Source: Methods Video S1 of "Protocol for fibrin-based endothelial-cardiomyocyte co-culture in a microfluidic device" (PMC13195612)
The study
The authors describe how to mix human iPSC-derived cardiomyocytes with human umbilical vein endothelial cells (HUVECs) in a fibrin gel, load the mixture into the central channel of a commercial, optically clear microfluidic chip, and culture and image it. The central gel lane is flanked by side channels that carry medium, and posts help confine the gel. The co-culture medium contains VEGF and aprotinin, a protease inhibitor that limits fibrin breakdown.

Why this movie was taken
It is a representative example of a live co-culture in the chip at day 3. It is a single brightfield view, so no fluorescent marker is shown and colours do not identify cell types. Both cell types were seeded at 9.0 × 10^6 cells/mL each. Scale bar 250 µm (black bar, lower right). No clock is printed, and the frame interval and recording length are not stated; many frames in the file are repeats.

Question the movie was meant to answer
What does the living co-culture look like in the chip at day 3, and is there any movement in it, and if so where and with what timing?

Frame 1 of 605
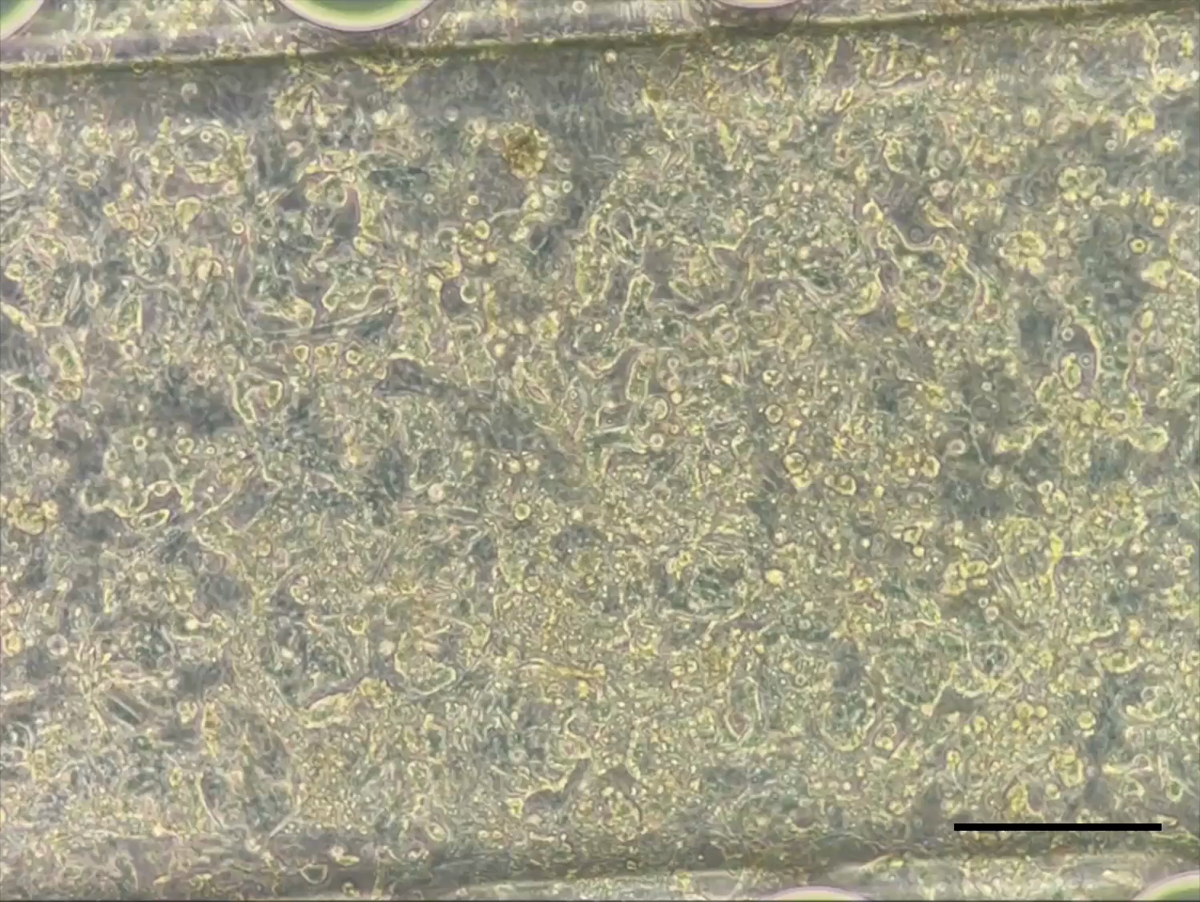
Human cardiomyocytes and endothelial cells share a fibrin gel here, three days after being seeded together at equal density, and they fill the central lane, just under 1 mm wide by the scale bar, from wall to wall. Medium in the flanking channels feeds them by diffusion through the gel. In other fibrin cultures, VEGF drives HUVECs to elongate, join into cords and hollow out lumens, while aprotinin slows their plasmin from dissolving the matrix. iPSC-derived cardiomyocytes fire spontaneously: each action potential admits calcium, calcium release from internal stores amplifies it, and the sarcomeres shorten. Neighbours coupled by gap junctions beat together, and the fibrin passes their pull to cells that do not contract. The movie can therefore test whether the tissue moves, where, and whether separate regions share a rhythm.

At this moment many cells have spread into elongated, branching shapes, so they have adhered to and remodelled the matrix, while others remain round, singly or in small clumps, and some of these may be dying. Smooth-edged, cell-poor spaces with curved borders, some holding round cells, could be early lumens or pockets of degraded fibrin. Without markers, shape alone cannot assign either cell type, and one frame cannot show beating.

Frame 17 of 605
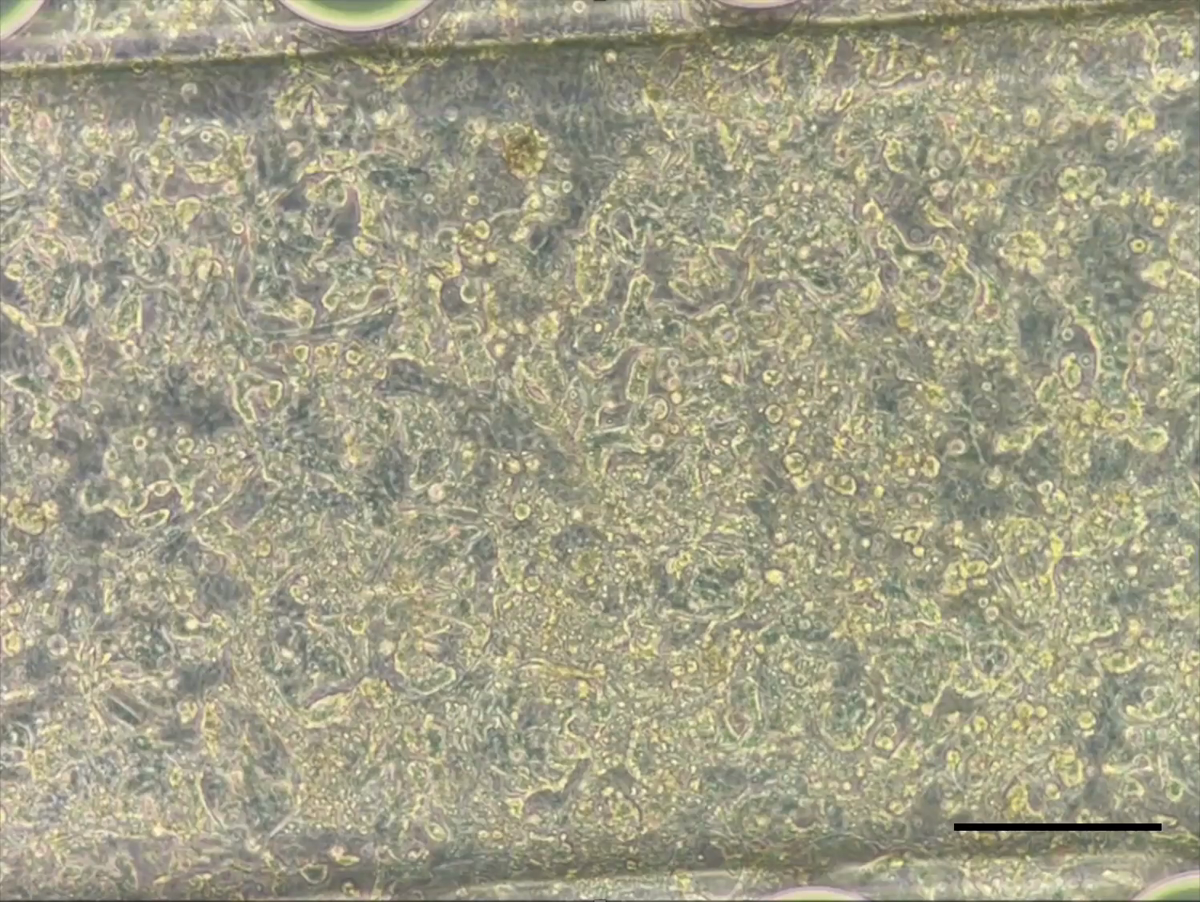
The co-culture is seen at rest, but this stretch is one moment rather than an observed quiet period. Spread cells, round cells and the borders of the cell-poor spaces are identical throughout because the file repeats a single picture, so no living time passes between its frames and the stillness says nothing about beating.

The repeated picture is still useful as a reference for cell positions. iPSC-derived cardiomyocytes spend most of each cycle relaxed when they beat slowly: calcium has been pumped back into stores and out of the cell, and the stretched fibrin and neighbouring cells have recoiled. In one set of recordings, wild-type iPSC-derived cardiomyocytes averaged 22 beats per minute (PMC5754453), so a randomly chosen instant would often fall between beats. Endothelial migration and lumen growth usually take hours and would not be expected to show here either. Whether any region contracts can only be judged once distinct pictures begin.

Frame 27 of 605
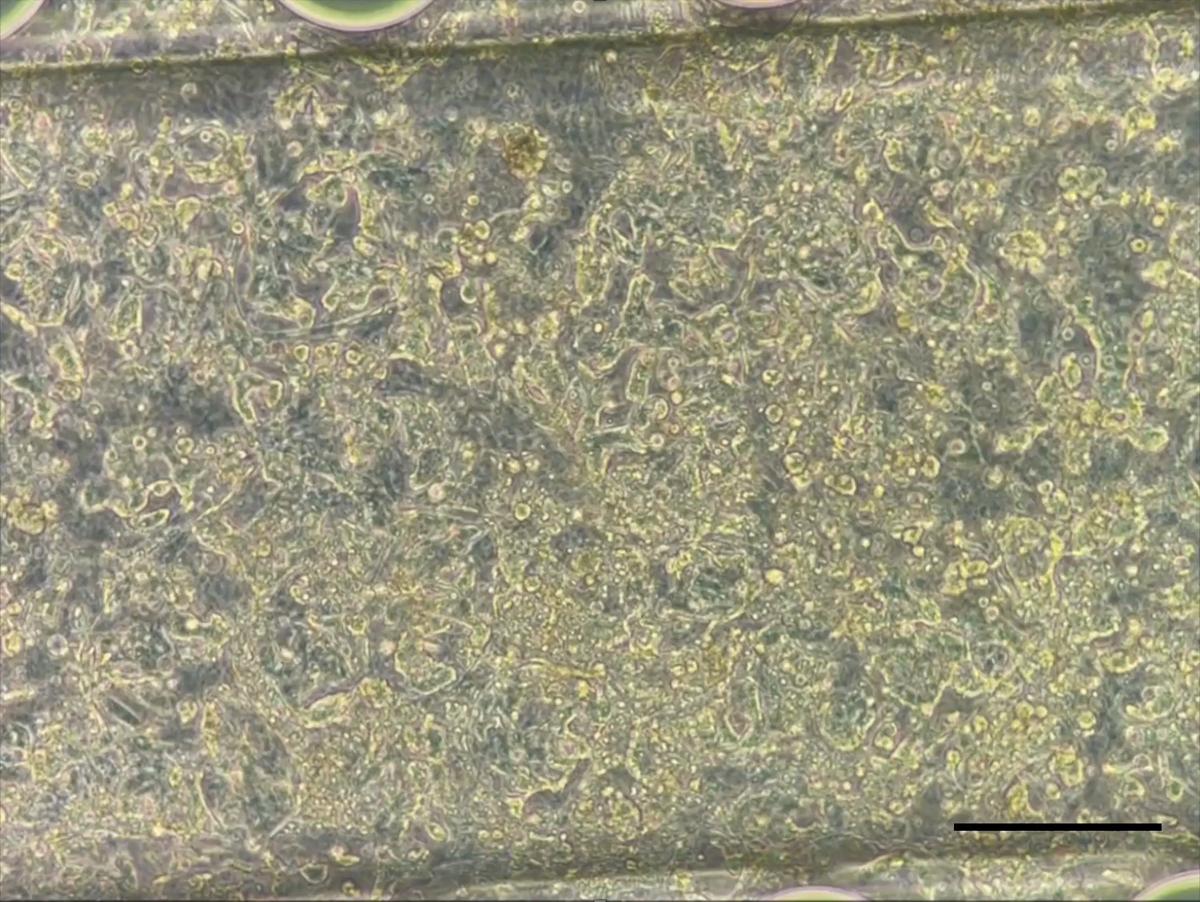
The co-culture still shows no resolvable contraction. The spread cells, the round cells among them and the curved rims of the cell-poor spaces keep their positions relative to one another and to the lane walls. Cell edges look slightly crisper across the whole field, but without displacement this is more likely an image-quality change than cells shortening.

The stillness extends the resting baseline. A beating cluster strong enough to deform the gel should pull neighbouring cells and space borders toward it, then let them recoil, and neither phase appears here. The cardiomyocytes may be between beats, with myosin largely detached from actin while cytosolic calcium is low, or their shortening may be too small to see at this magnification. Because many frames are repeats, a brief twitch could also fall between distinct images, so the quiet interval cannot set a beat rate.

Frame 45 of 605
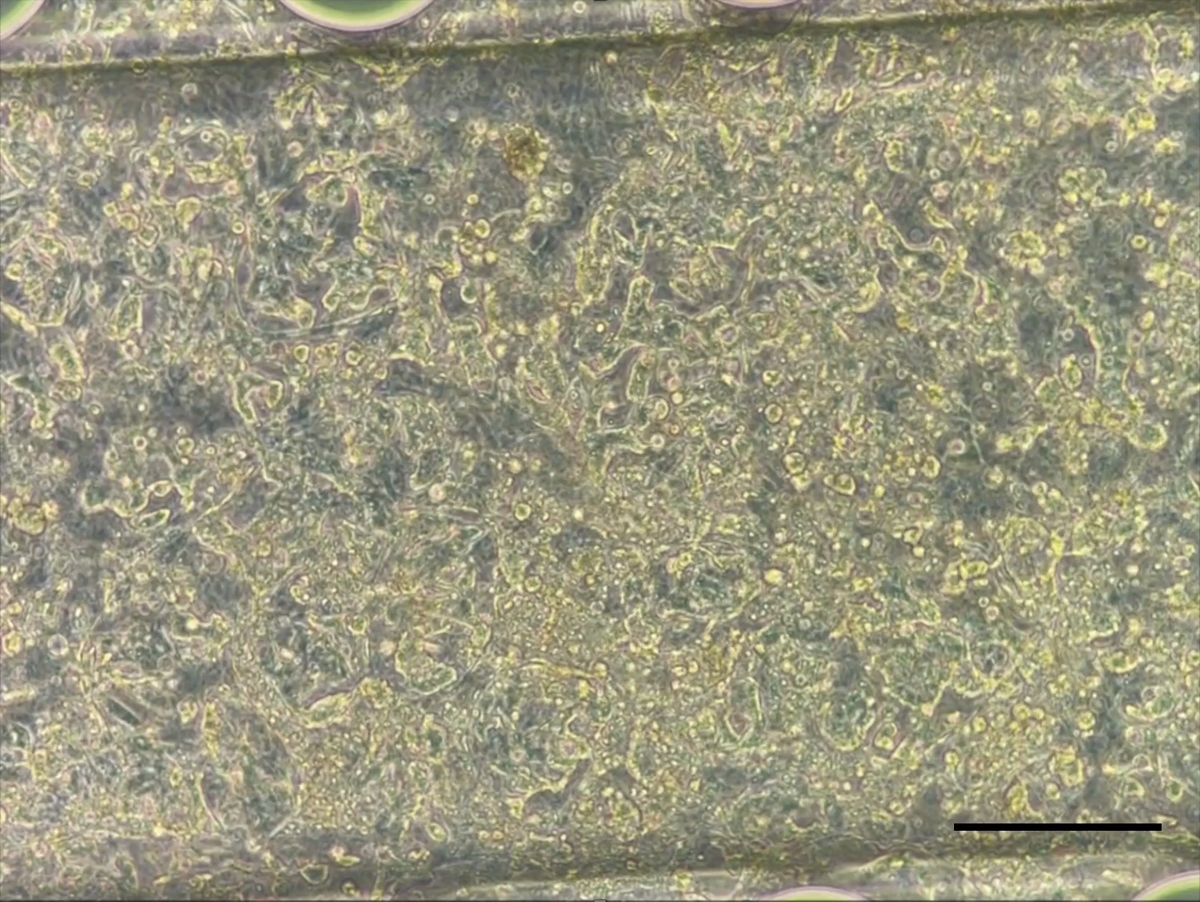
Cardiomyocytes in the half of the lane rich in round cells begin to contract together. From about frame 35 to 39 the tissue there starts to shift, and by frame 45 it has covered roughly 60% of a pull that is still growing. Neighbouring patches move in different directions toward several local centres while the lane wall makes no matching move, so the displacement comes from cells shortening and not from stage drift. The moving region crosses the lane's midpoint and includes the tissue around the dark compact clump.

Its parts start within a few frames of one another, very slightly earlier toward the round-cell end. That near-simultaneous start probably reflects action potentials passing quickly through gap junctions in a well-coupled cardiomyocyte network, although calcium and voltage are not imaged. Each site has moved only about a micrometre, which is easy to miss by eye. Cells at the far end of the elongated half are still at rest, so the contraction does not yet involve the whole lane.

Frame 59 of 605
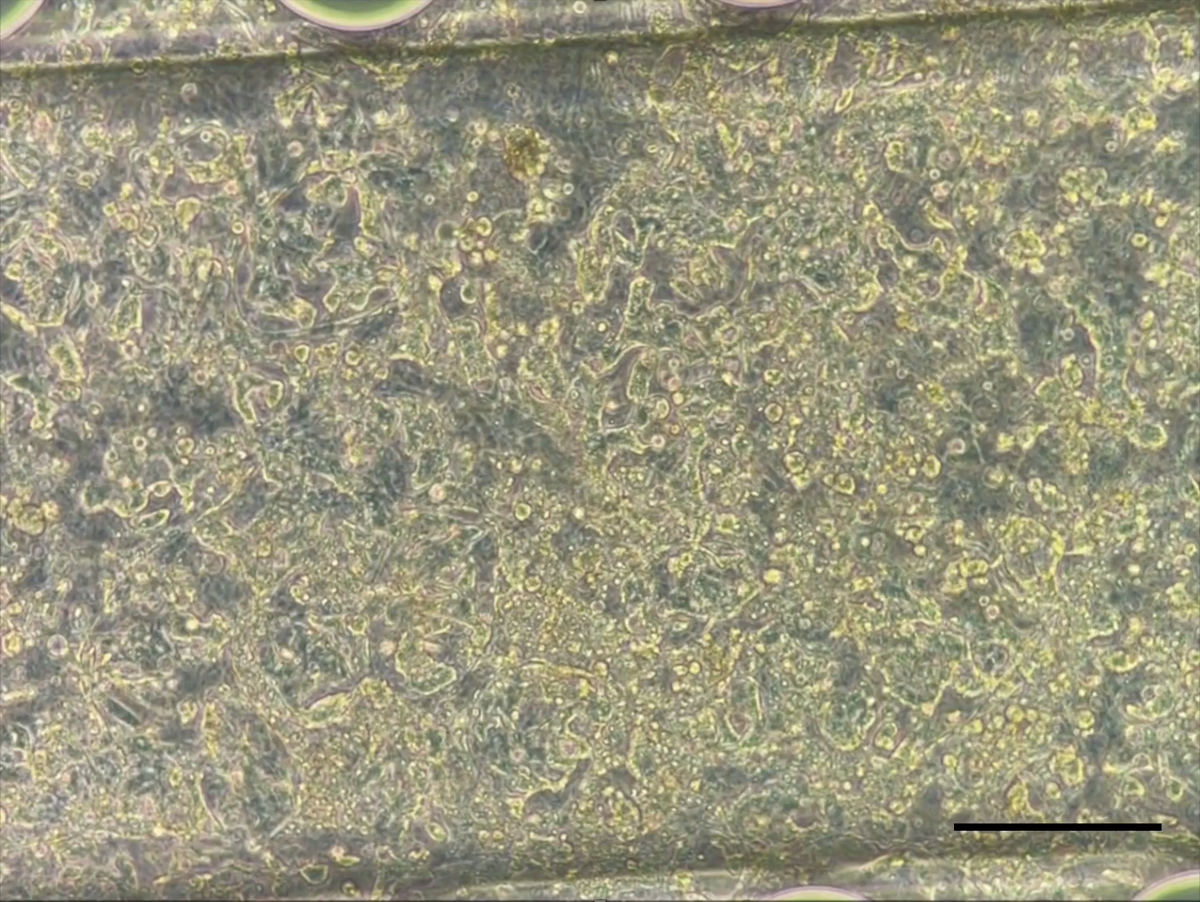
The contracting region reaches full shortening. Around frames 55 to 59 the round-cell half and the tissue around the dark compact clump are pulled furthest, with most sites displaced by about 1 to 2 µm and the strongest by about 3 µm. Cells converge on several centres and stretch the strips between them, as expected when many small cardiomyocyte groups shorten against fibrin and less contractile neighbours. The branching strand beside the crescent-shaped space hardly moves, so a landmark near a balance point between pulls can look quiet while tissue around it contracts.

The far end of the elongated half remains at rest. The force of the active region therefore dies out over the intervening gel instead of dragging the whole lane, and the electrical trigger has not visibly reached the resting cells or has not yet made them shorten. At the boundary between them, close to the opposite lane wall from the scale bar, one patch of elongated cells is just starting to move.

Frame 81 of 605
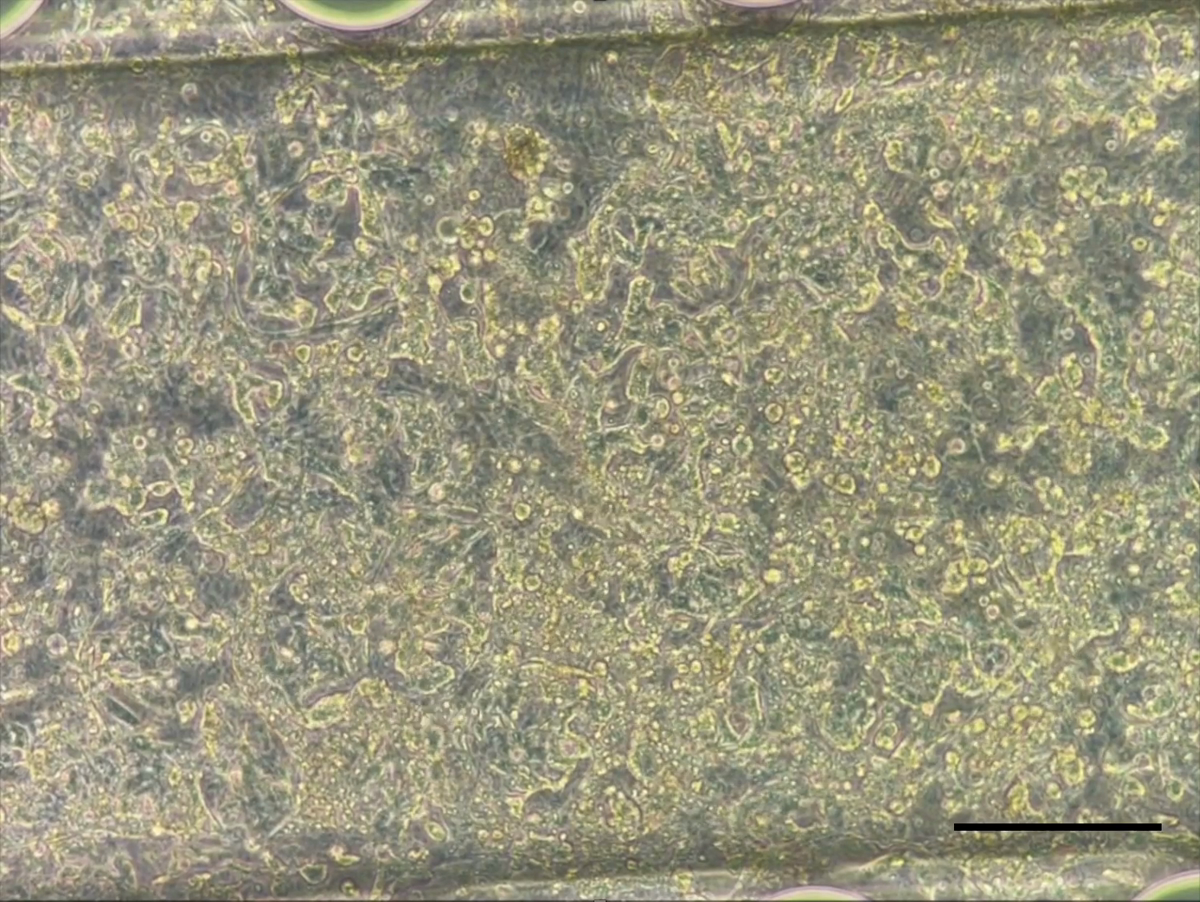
Contraction now appears in the half rich in elongated cells while the first region starts to let go. The patch at the boundary shortens first. Then, from about frame 71 to 73, the tissue around the small gap with two bright-edged cells and a patch against the lane wall nearer the scale bar begin to pull. By frame 81 this second region has reached nearly 80% of a pull that is still rising. The cells bordering the gap shift by about a micrometre, while the first region has relaxed to about 70%.

The second region reaches half its pull about 36 frames after the first, yet cells within each region start almost together. A lag concentrated at the boundary suggests slow or fragile coupling there, perhaps through a thin cardiomyocyte bridge or intervening endothelial cells. In rat and mouse-type cell networks built on chips, inserting non-muscle cells between cardiomyocytes slows the signal (PMC3123623). Separate pacemakers, or a pull from the first region triggering the second, remain possible.

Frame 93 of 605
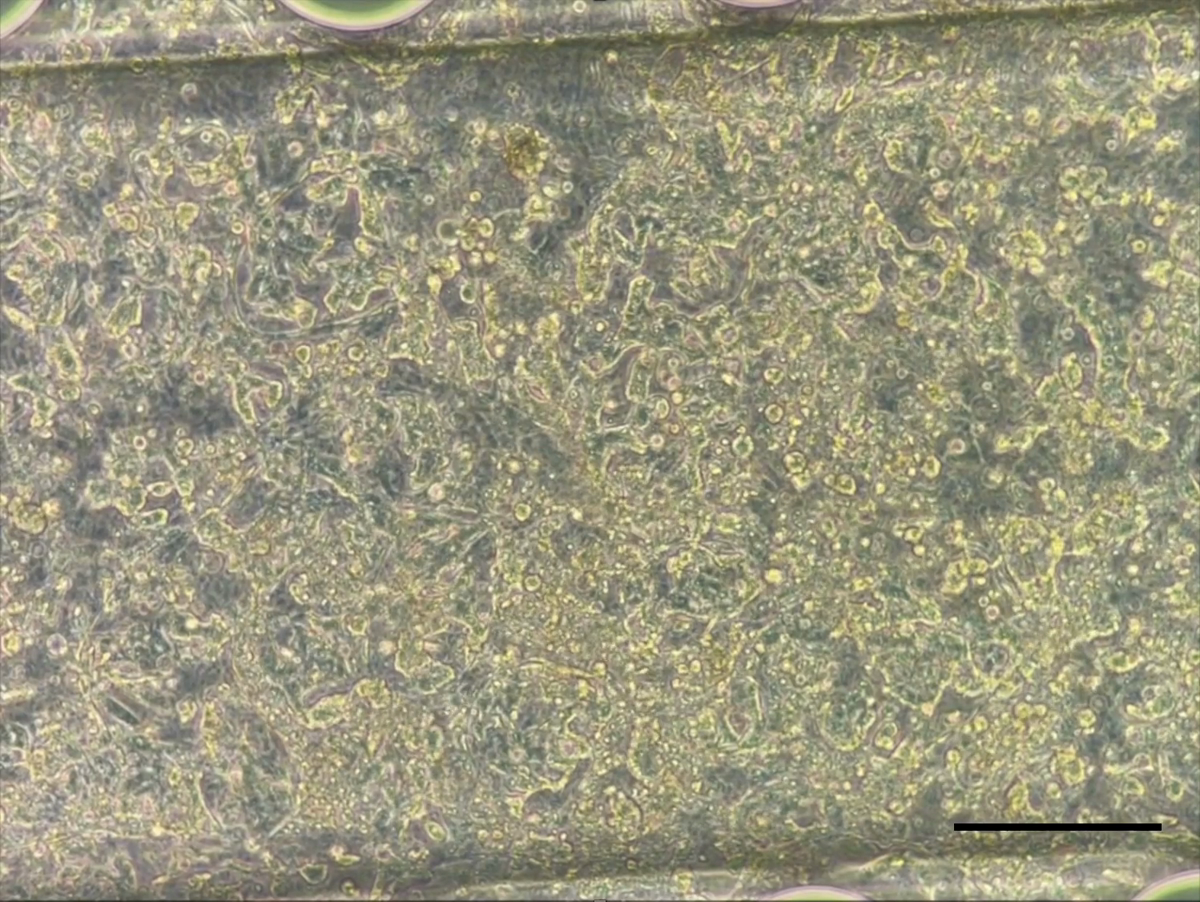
The co-culture remains mechanically quiet, with no contraction that exceeds frame-to-frame flicker. In the part of the lane rich in round cells, the crescent-shaped, cell-poor space keeps its width, and the cells along its rim, the clumps beside it and the thin strand nearby hold their spacing. Fine texture varies slightly without any inward pull and recoil. The patch flagged in the last note shows no repeated movement either, which makes flicker the likelier reading of its earlier variation.

A strongly coupled cardiomyocyte sheet spanning the lane would probably move many landmarks together during a beat, so none is visibly contracting in this interval. Small, isolated groups shortening against the fibrin could still go undetected, and with the elapsed time unknown, relaxed cells between beats cannot be excluded. The stable rim also shows no measurable widening of the space, as expected if matrix breakdown and endothelial remodelling are much slower than this recording.

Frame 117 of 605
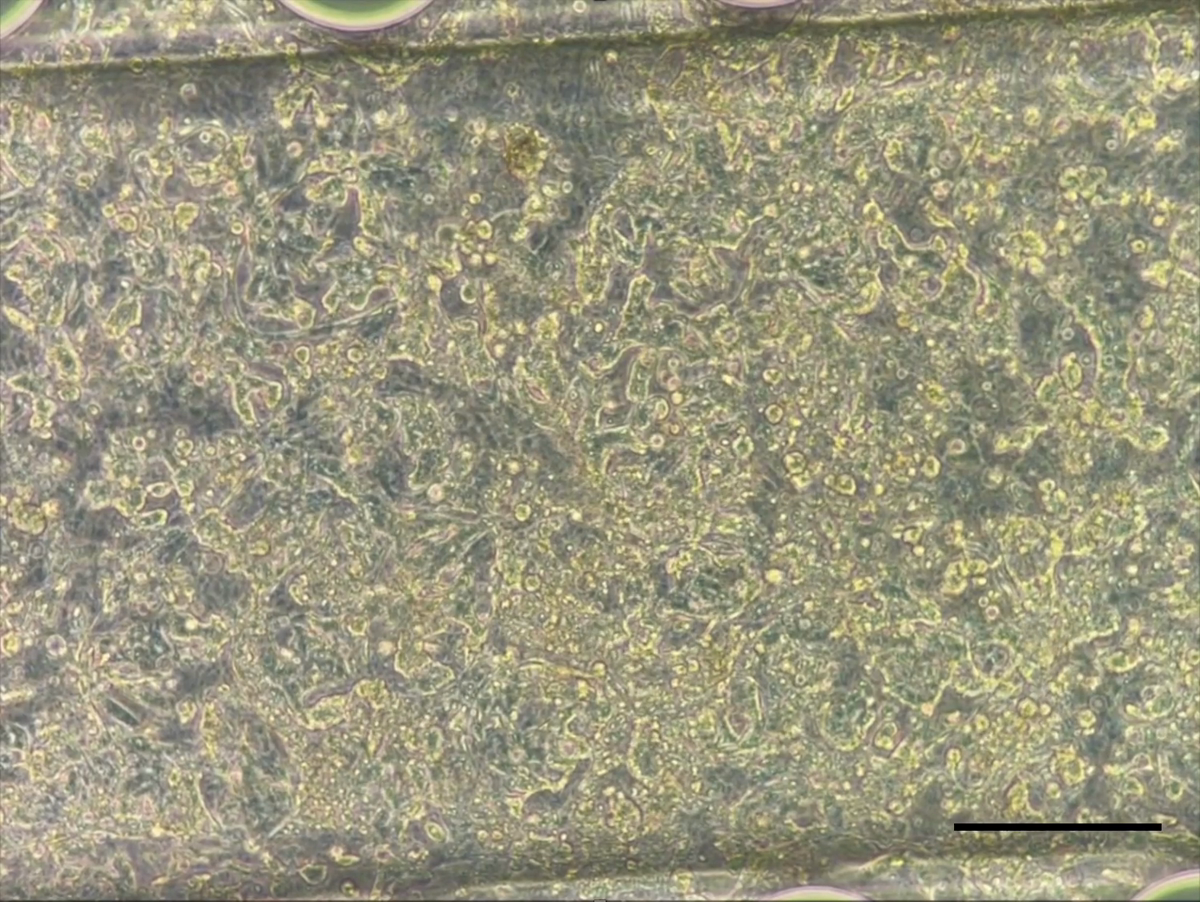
The co-culture again shows no identifiable contraction. In the part of the lane rich in round cells, the branching strand, the round-cell clumps and the curved rim of the crescent-shaped space keep their spacing throughout. Fine cell outlines soften slightly across much of the field, but without a shared displacement toward any cluster this fits focus or compression better than shortening.

The landmarks also show no slow, cumulative creep from the earlier baseline, so the gel is not visibly compacting or relaxing. Adherent cells probably keep a steady actomyosin tension on the fibrin, and a constant pull balanced by the matrix and its anchorage would produce no movement. What is missing is a visible phasic pull of the kind a calcium-triggered beat would add. Cardiomyocytes resting between beats, or twitching too weakly to deform the gel, remain possible, and no rhythm can be assigned.

